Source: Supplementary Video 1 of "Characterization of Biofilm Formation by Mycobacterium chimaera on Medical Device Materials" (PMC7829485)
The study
The authors grow Mycobacterium chimaera, a slow-growing, rod-shaped non-tuberculous mycobacterium linked to contaminated surgical heater-cooler devices, in broth or autoclaved tap water. They use staining, 3D laser scanning microscopy and electron microscopy to study how it colonises materials such as stainless steel, titanium, silicone and polystyrene.

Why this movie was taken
It is a light-microscope recording of the bacteria in water, made to examine the behaviour of the cells. M. chimaera was grown in autoclaved tap water in a 6-well cell culture plate at 30°C for a week, then recorded with a Keyence BZX 800 microscope. The strain is not stated for this movie. No fluorescent marker or stain is mentioned; the image is greyscale, in a single panel with black bars at the left and right. There is no printed clock or scale bar, and the frame interval, playback speed and magnification are not given. No control recording is shown.

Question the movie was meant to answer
Do M. chimaera cells in tap water show motility or not?

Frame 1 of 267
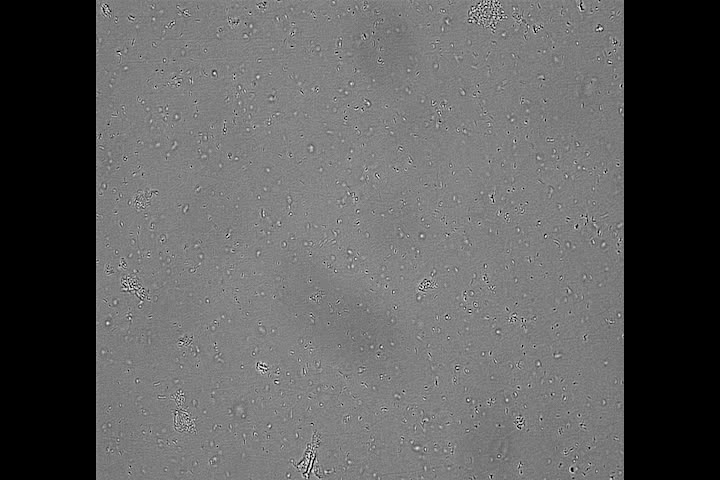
Mycobacterium chimaera is living here as a mixed population of single rods and small aggregates after a week in nutrient-poor tap water. Most cells are dispersed as short rods, alone or in twos and threes, while a minority have gathered into clumps of perhaps a dozen to many tens of cells. The contrast is unstained, so it cannot separate live from dead cells. Sharp rods lie in the focal plane and blurred discs or rings are probably cells above or below it, so at least part of the population seems to be suspended rather than settled on the plastic.

Mycobacteria wrap themselves in a waxy envelope of mycolic acids and surface glycolipids. In other work this hydrophobic coat makes cells stick to each other and to surfaces, and daughters often stay attached after division; either route could have built these clumps, which may be early biofilm seeds. Mycobacteria are classically considered non-flagellated, although some species spread by passive sliding as growing colonies push outward.

The recording asks whether these cells propel themselves. Micrometre-sized rods jiggle and tumble by Brownian motion and drift together in currents, so real motility would need sustained, independently directed paths. A single frame cannot yet decide this.

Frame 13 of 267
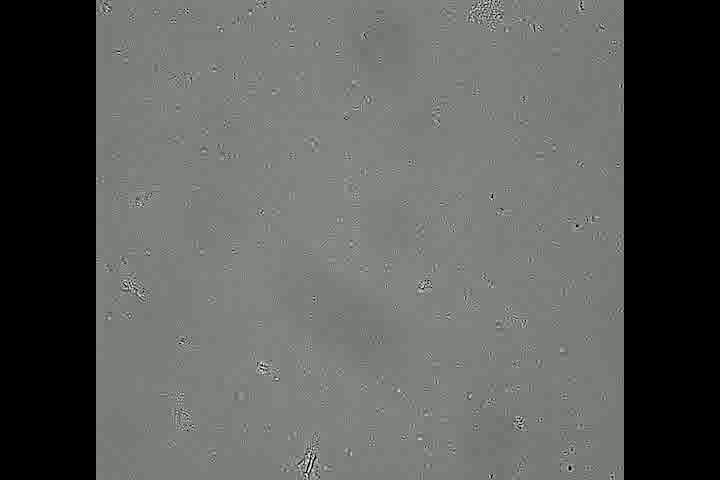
Many of the mycobacteria are suspended and already being carried together by a slow current, while other cells and most clumps stay put. Over the first nine frames, while the picture is still sharp, cells across the whole field drift the same way. Of 144 that clearly travel, 142 head within 45 degrees of the common course and none goes the opposite way. The largest blurred disc, a cell or small group well above the focal plane, is among the fastest, moving about three quarters of the width of the small compact clump nearby.

Parallel headings at unequal speeds fit passive transport, whereas swimmers would set off in unrelated directions. The small sharp rods mostly stay still and the blurred ones more often move, as expected if the first have settled on the plastic and the second hang in the water. Drifting cells also wander slightly sideways, more than the still ones, which is probably Brownian motion, although fading detail may add to it.

Six clumps do not shift at all, so the plate itself is not moving; their waxy surfaces probably hold them to the plastic (*M. avium* complex cells adhere to many materials through surface hydrophobicity [PMC6604937]). The largest aggregate, at the field's edge, and one mid-field clump creep very slightly with the drift. The apparent loss of most single cells at the end is a video-compression failure, not death, detachment or sinking.

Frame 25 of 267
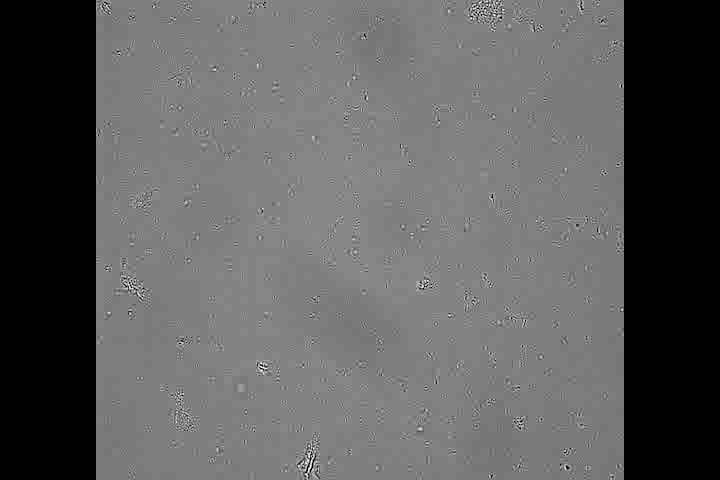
The loose mycobacteria keep drifting on the slow current, though the degraded picture now hides most of them. The blurred disc moves a little over half a compact-clump width, and a bright speck in the upper field follows a similar heading over roughly half that distance. A handful of other specks take the same course before the picture refresh, and none goes against it.

Most clumps stay anchored and intact through the refresh, which fits cells held together, and to the plastic, by their waxy envelopes. The largest aggregate, at the field's edge, is an exception: it creeps with the current by less than a tenth of a compact-clump width, many times more slowly than the disc, so it is probably only loosely held.

The many small specks that appear abruptly at the refresh are not new bacteria. Slow-growing mycobacteria typically need many hours to divide, and no paths lead to these places. The refresh has probably restored some detail of cells already there, along with compression patterns. Brownian jiggling and weak motility of faint single rods cannot be judged.

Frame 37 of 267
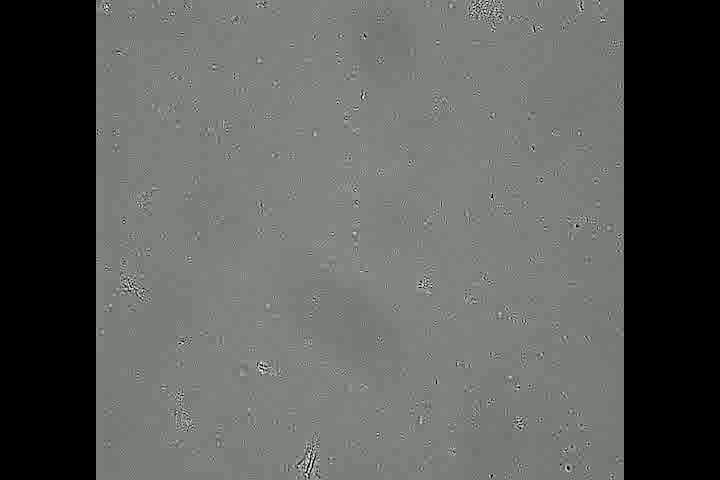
The loose mycobacteria continue to be carried passively, and more cells can be followed after the last picture refresh. The blurred disc moves roughly three quarters of a compact-clump width, and the bright speck in the upper field a little under half as far. About two dozen specks across the field move smoothly on nearly parallel courses between refreshes. None turns back or takes its own heading, as swimmers would.

Most aggregates and many isolated specks return to the same places after the closing refresh, which redraws the scene, so they are probably settled on or stuck to the plastic. Attached and suspended cells therefore lie side by side. The largest aggregate, at the field's edge, and a mid-field clump edge slowly along with the current, so not every clump is firmly held.

Other specks disappear or change shape only at the refresh, and compression is the likelier cause. An attached cell can hide a capacity to swim, so the still cells support non-motility less than the parallel drift of the free ones.

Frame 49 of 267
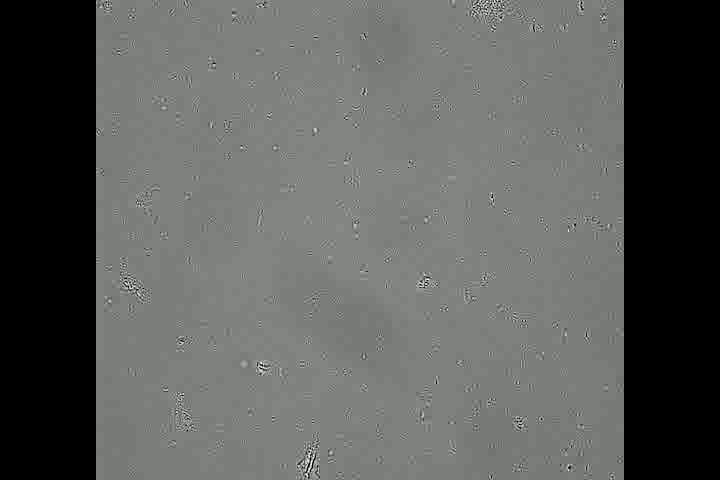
The loose mycobacteria still drift together on the slow current, with no swimmer among the cells that can be followed. The blurred disc moves about two thirds of a compact-clump width and, after the picture refresh, stands out as a compact bright spot beside that clump. The bright speck in the upper field shifts well under half as far on a similar course. The few other smoothly moving specks share the heading.

Most clumps and many isolated specks stay at the same sites, as cells stuck to the plastic would, and the clumps show no visible gain, loss or break-up of members. The largest aggregate, at the field's edge, has now crept a small but measurable distance with the current since the recording began. Its slowness suggests that it is loosely attached or sliding close to the plastic, where water moves slowest.

Many fainter specks change shape, vanish or appear together at the refresh, with no path linking old and new positions. Compression probably explains most of this, and the faintest rods remain untested.

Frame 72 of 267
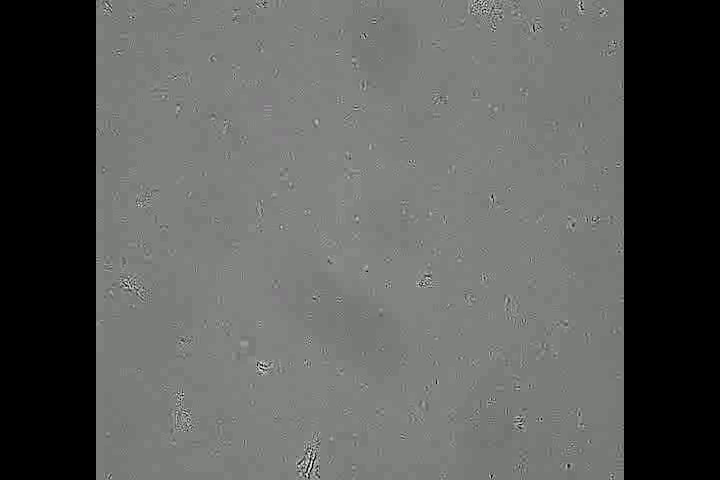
The suspended mycobacteria go on drifting, while most clumps and many settled cells stay fixed. The blurred disc beside the small compact clump, probably a cell or small group above the focal plane, moves steadily by a little over one clump width. Its path continues across the picture refresh, although it then looks blockier, so this is not only a compression effect. A bright speck in the upper field shifts a little under half as far, and one beside the large elongated clump about three quarters as far, in the same general direction. So do over a dozen other trackable specks.

Shared direction at unequal speeds fits passive transport better than swimming: in a weak current, cells higher in the water travel faster than those near the plastic, where flow slows toward zero. Swimmers would be expected to head in unrelated directions. Active movement by cells too faint to follow is not excluded.

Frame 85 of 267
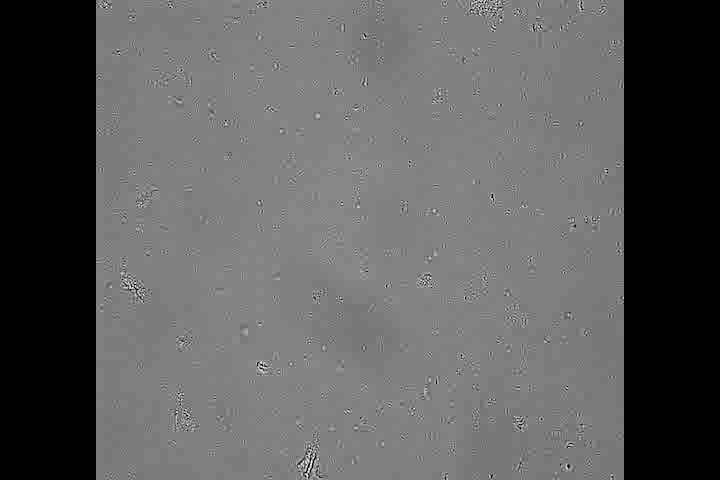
Some of the mycobacteria are still being carried passively by the weak current. The blurred bright disc beside the compact clump, probably a cell or pair above the focal plane, continues steadily away from it by somewhat less than one clump width. A second bright speck moves about half as far in nearly the same direction, as do over a dozen other trackable specks.

Each path looks slow and smooth, without the turns or independent headings expected of swimmers. The unequal speeds fit cells at different heights above the plastic. Slight warming or evaporation in the well could drive such flow, but this is a guess.

Most clumps and several settled cells remain in place after another picture refresh, so the whole field is not shifting. The largest aggregate, at the field's edge, creeps on with the current, too slowly to notice within one interval. The many specks that appear with the refresh are not new or arriving cells, because no paths lead to them. Jiggling of faint single rods remains unresolved.

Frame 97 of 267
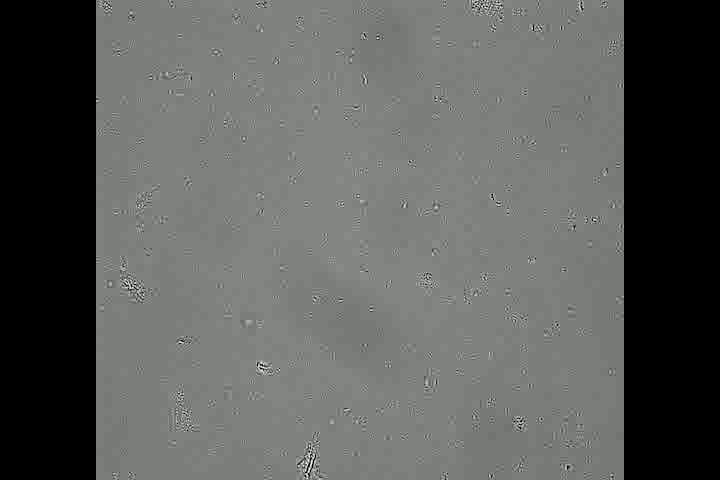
The mycobacteria still show no swimming, and the weak drift continues across the field. The blurred disc near the compact clump, probably a cell or pair above the focal plane, moves on in the same general direction by a little over half a clump width, without a burst, turn or reversal. A swimmer could also move straight, but would be expected to travel independently of the other loose cells.

The second bright speck, in the upper field, advances less than half as far in small steps. It loses its crisp form at the picture refresh but stays on its path, so it still supports the shared current. More than a dozen other specks that can be followed between refreshes take the same heading. The slower ones may lie nearer the plastic, where water moves less.

Most clumps keep their places through the refresh, as attached aggregates would, while the largest, at the field's edge, has clearly crept with the current since the start. Smaller groups change outline only at the refresh, so this is probably compression rather than cells dispersing.

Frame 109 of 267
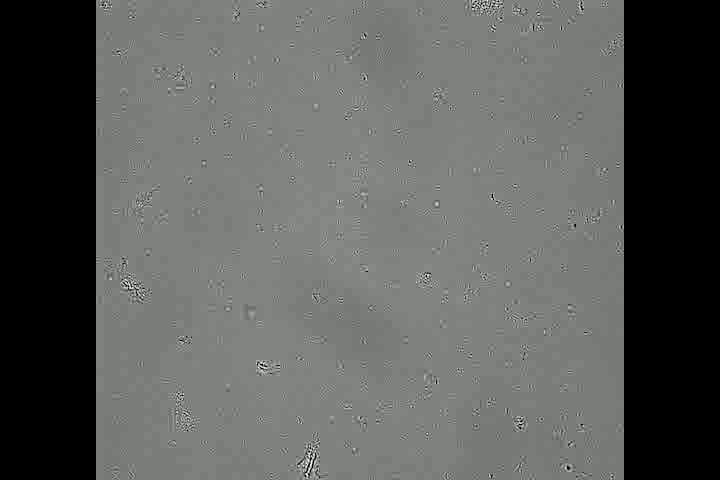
The weak drift of loose mycobacteria goes on at an unchanged pace in several separate cells. The blurred disc near the compact clump, probably a cell or pair above the focal plane, moves away by about half a clump width, at a slow, fairly even pace and on nearly the same heading as before. A second blurred speck, beside the large elongated clump, creeps the same way by somewhat less. The bright speck in the upper field moves a little over half as far as the disc, in small steps that do not wait for the picture refresh. Separated objects sharing a direction fit a gentle current better than swimming, since swimmers would be expected to choose unrelated headings.

Most clumps hold their positions, so neither the plate nor the focus is carrying the whole view along. The largest aggregate, at the field's edge, continues its very slow creep with the current, as a loosely held mass might. Changes in the compact clump's outline and in the faint specks come only with the picture refresh, and give no evidence of cells leaving, joining or dividing. Brownian jiggling of single rods remains untested.

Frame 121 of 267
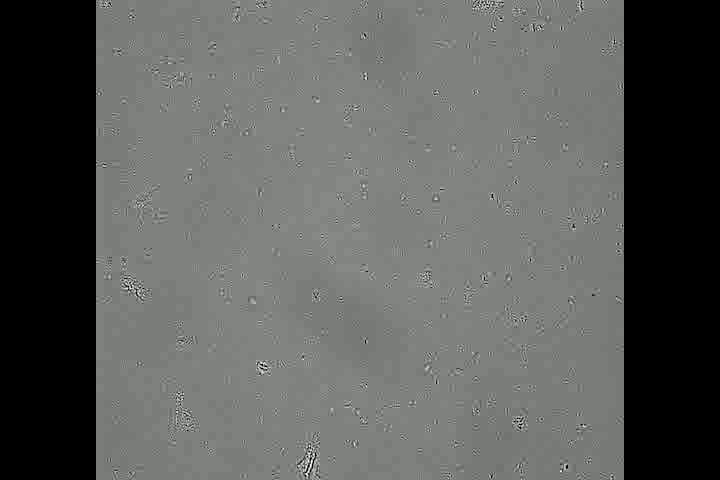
The loose mycobacteria are still drifting passively, as several well-separated cells show. The blurred disc, probably a cell or pair above the focal plane, moves a little over half a compact-clump width farther from that clump. At least two other bright specks, far from it and from each other, shift along nearly the same heading by roughly half to two thirds of that distance, and a small elongated group right of the shaded central area goes most of it. Cells swimming independently would be unlikely to hold parallel courses, whereas a gentle current would carry them together, and faster where they lie higher above the plastic.

The paths are smooth until the picture refresh. The larger step there may be the image catching up, so it is not evidence of an active burst.

Most clumps stay in place, as aggregates attached to the plastic would, although the largest, at the field's edge, still creeps slowly with the current. The compact clump looks smaller and faint groups rearrange only at the refresh, so neither shows cells dispersing. Brownian jiggling of the faint rods remains untestable.

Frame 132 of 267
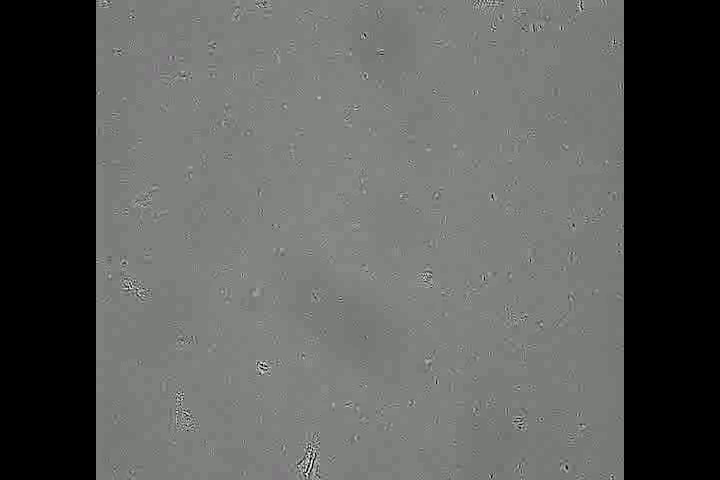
The loose mycobacteria are still being carried together by a weak current, and none breaks away like a swimmer. The blurred disc, probably a cell or pair above the focal plane, moves about another half compact-clump width from that clump, in small, even steps. A bright speck in the upper half of the field shifts less than half as far on a similar course. One near the large elongated clump moves about two thirds as far as the disc on a similar heading. No picture refresh produces these steps, so the slow, continuous transport is more convincing than last time.

Most aggregates and several sharp specks hold their places, as attached cells would. The largest aggregate, at the field's edge, does not: it keeps creeping with the current, far more slowly than the free cells, and part of it has by now left the view. A small dark spot in the shaded central area fades almost in place. It could be a cell leaving focus, but many faint specks fade with it, so compression is likelier than loss of cells. Brownian jiggling still cannot be judged.

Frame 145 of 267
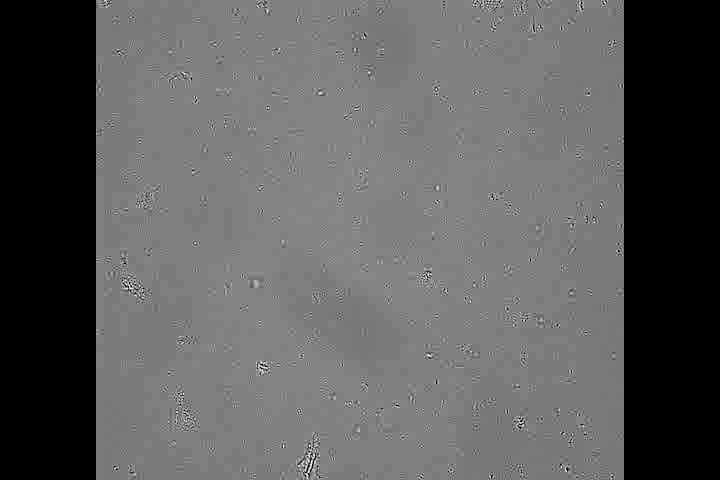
The loose mycobacteria are still drifting passively, and the steadiness of that drift now adds to the argument. The blurred disc, probably a cell or pair above the focal plane, moves a little over half a compact-clump width farther from that clump, about what it covered in each of the last two intervals. Brownian motion alone would make its path wander and reverse, so this persistent progress needs a directional cause, most simply a gentle current.

The speck beside the large elongated clump goes about two thirds as far on a similar heading, and one in the upper field shifts less. Part of each displacement appears only at a picture refresh, so those steps are not swimming bursts.

Most aggregates keep their places through the refresh, as attached cells would. The largest, at the field's edge, goes on creeping out of view while a few cells just below it stay behind, so it is sliding past attached neighbours. Specks that reappear with the refresh have no paths leading to them, so they show no recruitment or growth. No recognisable cell shows independent propulsion, but the faint single rods remain untested.

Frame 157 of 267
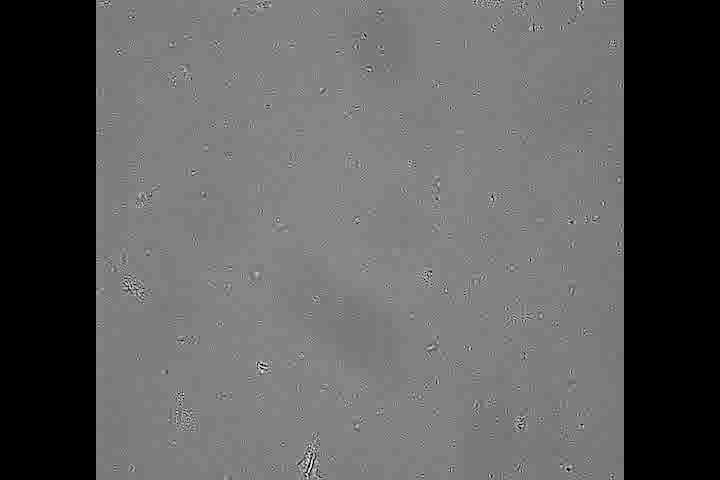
The loose mycobacteria are still drifting slowly without any sign of swimming. The blurred disc, probably a cell or pair above the focal plane, moves a little over half a compact-clump width farther from that clump. It creeps smoothly at first, and its larger last steps lie close to the picture refresh, so they are not a burst of propulsion.

The bright speck in the upper half of the field advances a little under half as far in small, even steps, and the small elongated group right of the shaded central area about three quarters as far on a similar heading. The speck beside the large elongated clump barely moves before it is lost at the refresh, so it adds little. The other specks that move smoothly between refreshes share the common course, as cells in a weak current would, nearer the plastic more slowly.

Most clumps hold their places, as attached aggregates would, while the largest keeps sliding slowly out of view at the field's edge. A small compact speck between the disc and the upper field stretches, then cannot be matched after the refresh, so it shows neither swimming nor detachment. Brownian jiggling remains unresolved.

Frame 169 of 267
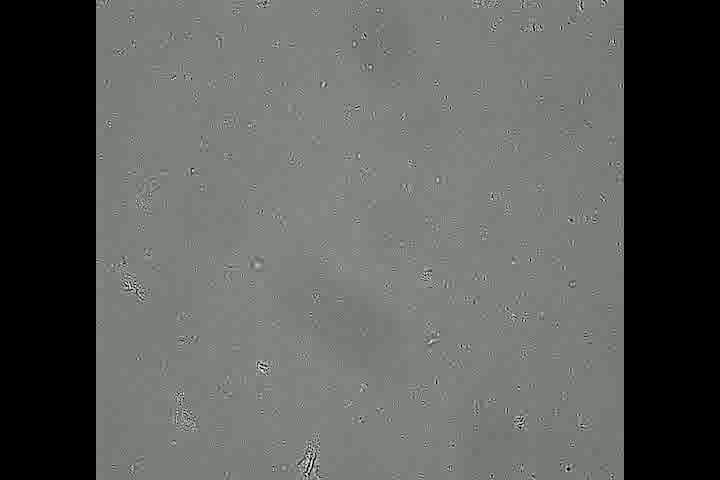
The loose mycobacteria are still being carried together by a gentle current. The blurred disc, probably a cell or pair above the focal plane, moves about half a compact-clump width farther from that clump. The bright speck in the upper field travels about half as far as the disc along a nearly parallel path. Most of both movements come before the picture refresh, so they are not redrawing errors, and neither cell turns, reverses or darts as a swimmer might. A small elongated group right of the shaded central area shifts the same way by about four fifths of the disc's distance, though its changing outline makes this less exact.

Most clumps stay in place, as attached aggregates would, so the whole view is not moving; only the last part of the largest aggregate remains in sight at the field's edge, still creeping out with the current. Faint specks that fade or reappear leave no traceable paths, so their Brownian jiggling or weak motility remains untested.

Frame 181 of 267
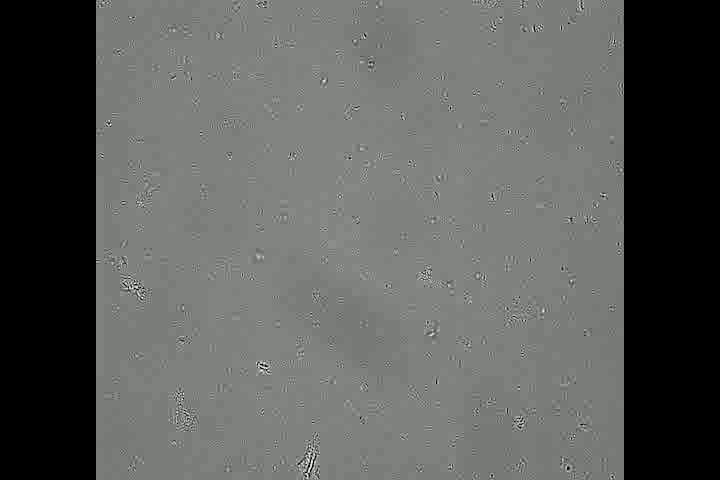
The loose mycobacteria are still drifting passively on the same slow current, and none swims. The blurred disc, probably a cell or pair above the focal plane, moves about half a compact-clump width farther from that clump, most of it in small, even steps before the picture refresh. The small elongated group right of the shaded central area shifts about three quarters as far along a similar heading, also mostly before the refresh, although its outline still changes.

The bright speck in the upper field moves less than half as far as the disc, in steps so small that it looks still from frame to frame, and it holds the same course. A cell in slower water nearer the plastic would do this.

Most clumps keep their places, as attached aggregates would, while only a thin rim of the largest remains in view at the field's edge. A dark speck on the side toward the large elongated clump's neighbours cannot be followed reliably, and the specks appearing at the refresh have no paths leading to them, so arrival, detachment and the faint rods' own motion remain untested.

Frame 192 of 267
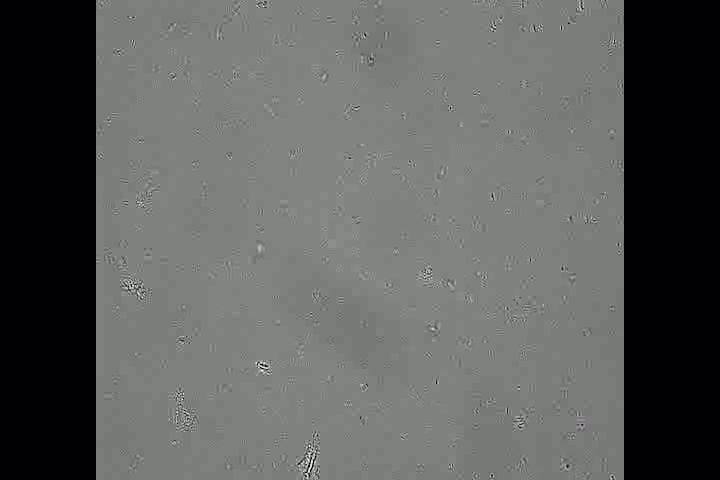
The loose mycobacteria are still carried together on the slow current, and several show it without help from a picture refresh. The blurred disc, probably a cell or pair above the focal plane, moves about half a compact-clump width farther from that clump in small steps. The bright speck in the upper field, a darker speck in the shaded patch near it, and a small speck on the far side of the central area shift roughly half as far along broadly similar headings. This parallel, unequal movement again fits cells at different heights in a gentle flow, with none darting or turning like a swimmer.

The small elongated group right of the shaded central area changes outline but also advances, by about two thirds of the disc's distance, so it still belongs to the drift.

Most clumps hold their places, as attached aggregates would. The last recognisable rim of the largest aggregate slips toward the field's edge; this is slow transport of a loosely held mass, not its break-up. Many faint specks dim where they are, more likely through compression than cell loss, so their own motion remains untested.

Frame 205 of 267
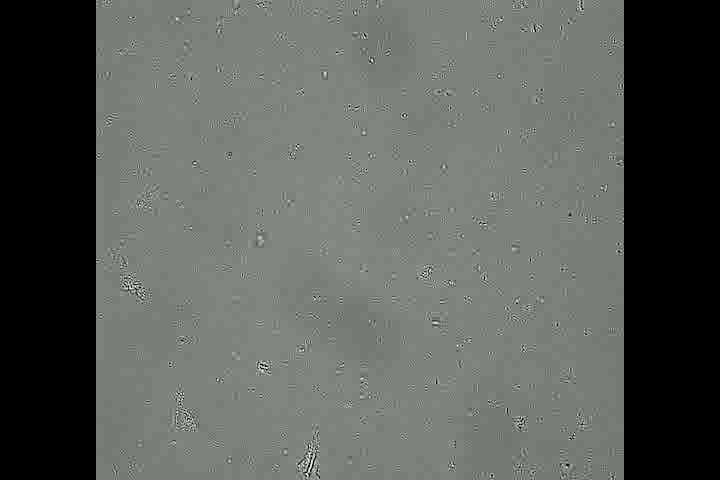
The loose mycobacteria are still being carried passively along the slow current, and none swims. The blurred disc, probably a cell or pair above the focal plane, moves about half a compact-clump width farther from that clump, more than half of it in small, even steps before the picture refresh. A bright speck on the far side of the central area goes about half as far on a nearly parallel course, also mostly before the refresh. The small elongated group right of the shaded area advances about three quarters as far as the disc, though its changing outline makes the distance uncertain.

The bright speck in the upper field covers a little under half the disc's distance, as a cell in slower water near the plastic might.

The largest aggregate, which has crept with the current since the start, is now essentially out of view, while a few cells it slid past stay fixed at the field's edge. Most other clumps hold their places, as attached aggregates would. Some aggregates are therefore loose enough to travel as a unit, although far more slowly than free cells. Specks appearing at the refresh have no paths leading to them, so they show no arrival or division, and the faint rods' own jiggling remains untested.

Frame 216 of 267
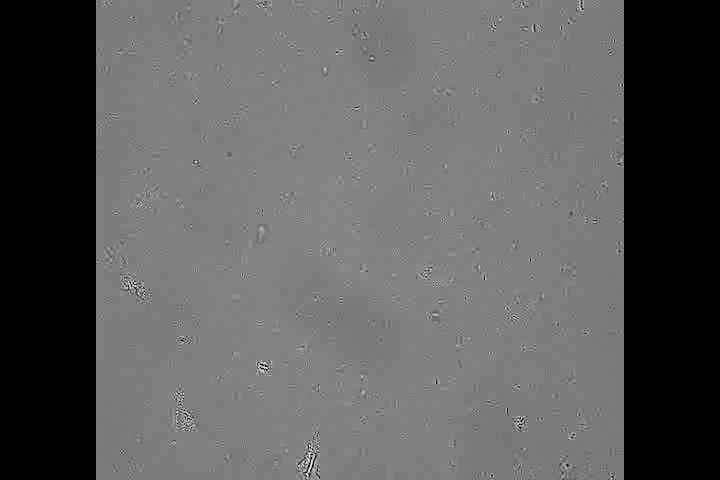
The loose mycobacteria are still being carried passively on the slow current, with no sign of swimming, and this interval shows it without a picture refresh. The blurred disc, probably a cell or pair above the focal plane, moves a little under half a compact-clump width farther from that clump in small, even steps. The small elongated group right of the shaded central area travels nearly as far in much the same direction, also gradually. That strengthens the case for including it in the drift, although its outline is still softening. The bright speck in the upper field advances about half the disc's distance, consistent with slower water nearer the plastic.

The aggregates and several dark specks hold their places, as settled or attached cells would. Many faint specks fade where they are, most likely through compression, so they show neither detachment nor death, and the single rods' jiggling remains untested.

